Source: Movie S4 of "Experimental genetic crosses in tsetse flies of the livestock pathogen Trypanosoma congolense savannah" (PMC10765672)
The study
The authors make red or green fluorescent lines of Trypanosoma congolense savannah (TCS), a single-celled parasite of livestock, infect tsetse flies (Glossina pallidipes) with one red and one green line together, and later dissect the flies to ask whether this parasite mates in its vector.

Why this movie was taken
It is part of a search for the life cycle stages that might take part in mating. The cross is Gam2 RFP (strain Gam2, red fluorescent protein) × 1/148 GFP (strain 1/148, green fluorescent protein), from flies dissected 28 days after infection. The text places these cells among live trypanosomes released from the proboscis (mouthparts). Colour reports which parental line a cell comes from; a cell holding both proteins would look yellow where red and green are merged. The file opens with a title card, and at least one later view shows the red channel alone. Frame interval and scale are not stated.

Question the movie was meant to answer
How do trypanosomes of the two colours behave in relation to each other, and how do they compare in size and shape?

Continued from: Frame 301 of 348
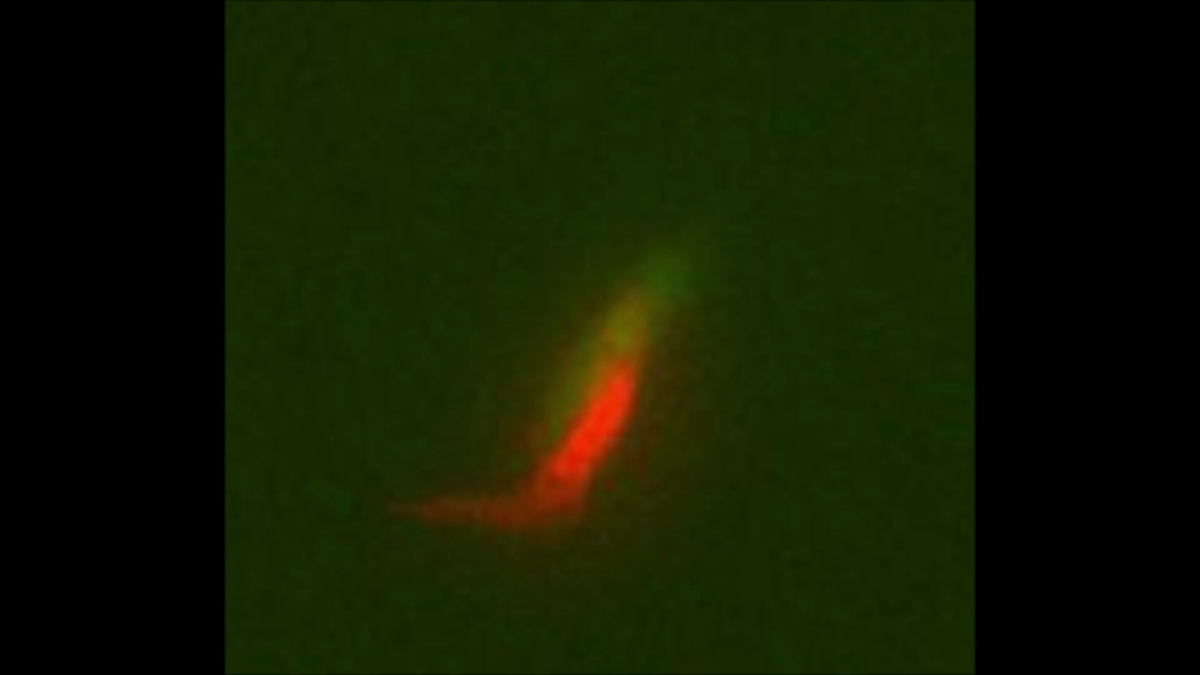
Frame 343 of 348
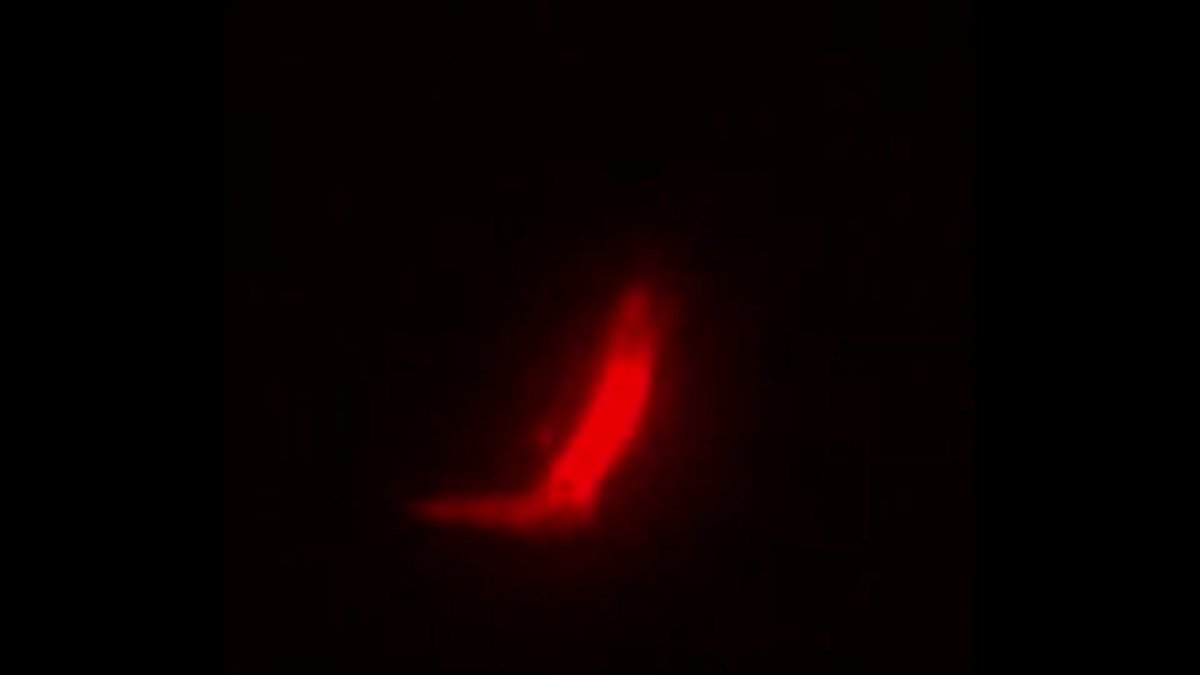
The Gam2 RFP and 1/148 GFP trypanosomes stay joined to the end of this record. In the merged view the Gam2 RFP cell holds its bend and the 1/148 GFP cell's upper tip shifts only slightly, so the contact resists what little beating remains.

The separate channels outline two whole cells. GFP fills a spindle that tapers to a fine point short of the RFP cell's bend, while RFP fills a longer, bent body with a drawn-out end. The GFP cell is somewhat shorter, at roughly 85% of the RFP cell's visible length, and about as broad. These shapes alone do not identify gametes.

The dimmer RFP zone along the partner's upper half is also present in the RFP view alone, so it is not GFP leaking into a merged image. It ends short of the GFP tip, which fits the RFP cell's own tapering end, although limited transfer remains possible. The lower extension still lacks clear GFP, which argues against complete fusion. One small RFP spot lies over the GFP cell's lower flank, and a faint speck sat near the same place in several merged images, so a one-off imaging flaw is less likely. It could be a vesicle, debris or slight transfer. The movie supports persistent contact between the lines, not proven mating.

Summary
*T. congolense* trypanosomes swim by beating a flagellum attached along the body. Cytosolic RFP or GFP reports parental line. After the title card (to frame 90), a joined body appears at frame 91. From frames 91 to 217 its two ends beat, curl and kink while its broad middle stays almost in place. Each image is held for six frames, so beat frequency cannot be read. Once the bright granules resolve, near frame 129, they keep their order but spread apart by about 9% from end to end by frame 217. Phase contrast alone could not show whether this was one cell or two.

Fluorescence resolved it. By frame 247 RFP fills a crescent that includes the bent lower extension, and at frames 253–259 GFP fills a spindle along the opposite flank, reaching the upper end. The merged view near frame 301 fits a Gam2 RFP and a 1/148 GFP cell, staggered and overlapping along their middles. By then the RFP cell is sharply bent, and a dimmer RFP zone reaches about a fifth of a cell length further along its partner than at frame 247. They remain together in the merged view and the separate channels shown up to frame 343. The views may not be one continuous recording, so contact duration is unknown. Neither fusion nor separation is seen.

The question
The movie answers this partly. One Gam2 RFP and one 1/148 GFP trypanosome stay closely apposed while their free ends beat (frames 91–217 for movement; 247–343 for identity). The RFP cell looks longer, with a drawn-out, sharply bent end (frame 343). The GFP cell is a curved spindle of similar width and roughly 85–95% of the RFP cell's visible length, depending on the view (frames 259 and 333), but its upper end is blurred, there is no scale, and bending distorts length. In Movie S5, another cross with the same GFP line, a pair also lies side by side but there the GFP cell is clearly the larger, so relative size does not follow the 1/148 line. The RFP-filled extension lacks clear GFP and the GFP tip lacks clear RFP, unlike the yellow cell of Movie S3, where both signals fill the same outline. Complete cytoplasmic mixing is therefore unlikely, and the mixed signal is best explained by overlap. A single pair cannot distinguish mating from adhesion or entanglement.

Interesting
1. The pair's opposite ends beat while its middle holds (frames 133–217). This could mean adhesion along the bodies or flagella, with the partners either parallel and staggered or antiparallel. I am fairly confident of the contact but not of the orientation. In *T. brucei*, mating cells interact by intertwining their flagella (PMC3928991), which is not visible here. Staining flagella and kinetoplasts, or electron microscopy, would show which structures touch; cell tracking could compare contact times for mixed-line and same-line pairs.

2. Bright granules spread slowly despite the held middle (frames 133 and 217), while debris nearby keeps its spacing. The upper granule lies in the region later filled by GFP and the lower ones in the region filled by RFP, so the two cells may slide slightly, although tilt or stretching could do the same. The granules are probably lipid droplets or acidocalcisomes; I am moderately confident that they are not the fluorescent proteins. Lipid and acidocalcisome dyes, with tracking in both fluorescent channels, would test this.

3. RFP reaches further along the GFP cell at frames 301–343 than at frame 247, and a small RFP spot lies over the GFP cell's lower flank (frame 343). A change of pose by the RFP cell is the likelier cause of the first; the spot could be a vesicle, debris or limited transfer. My confidence in transfer is low. Simultaneous two-channel confocal imaging and photobleaching could test for exchange.

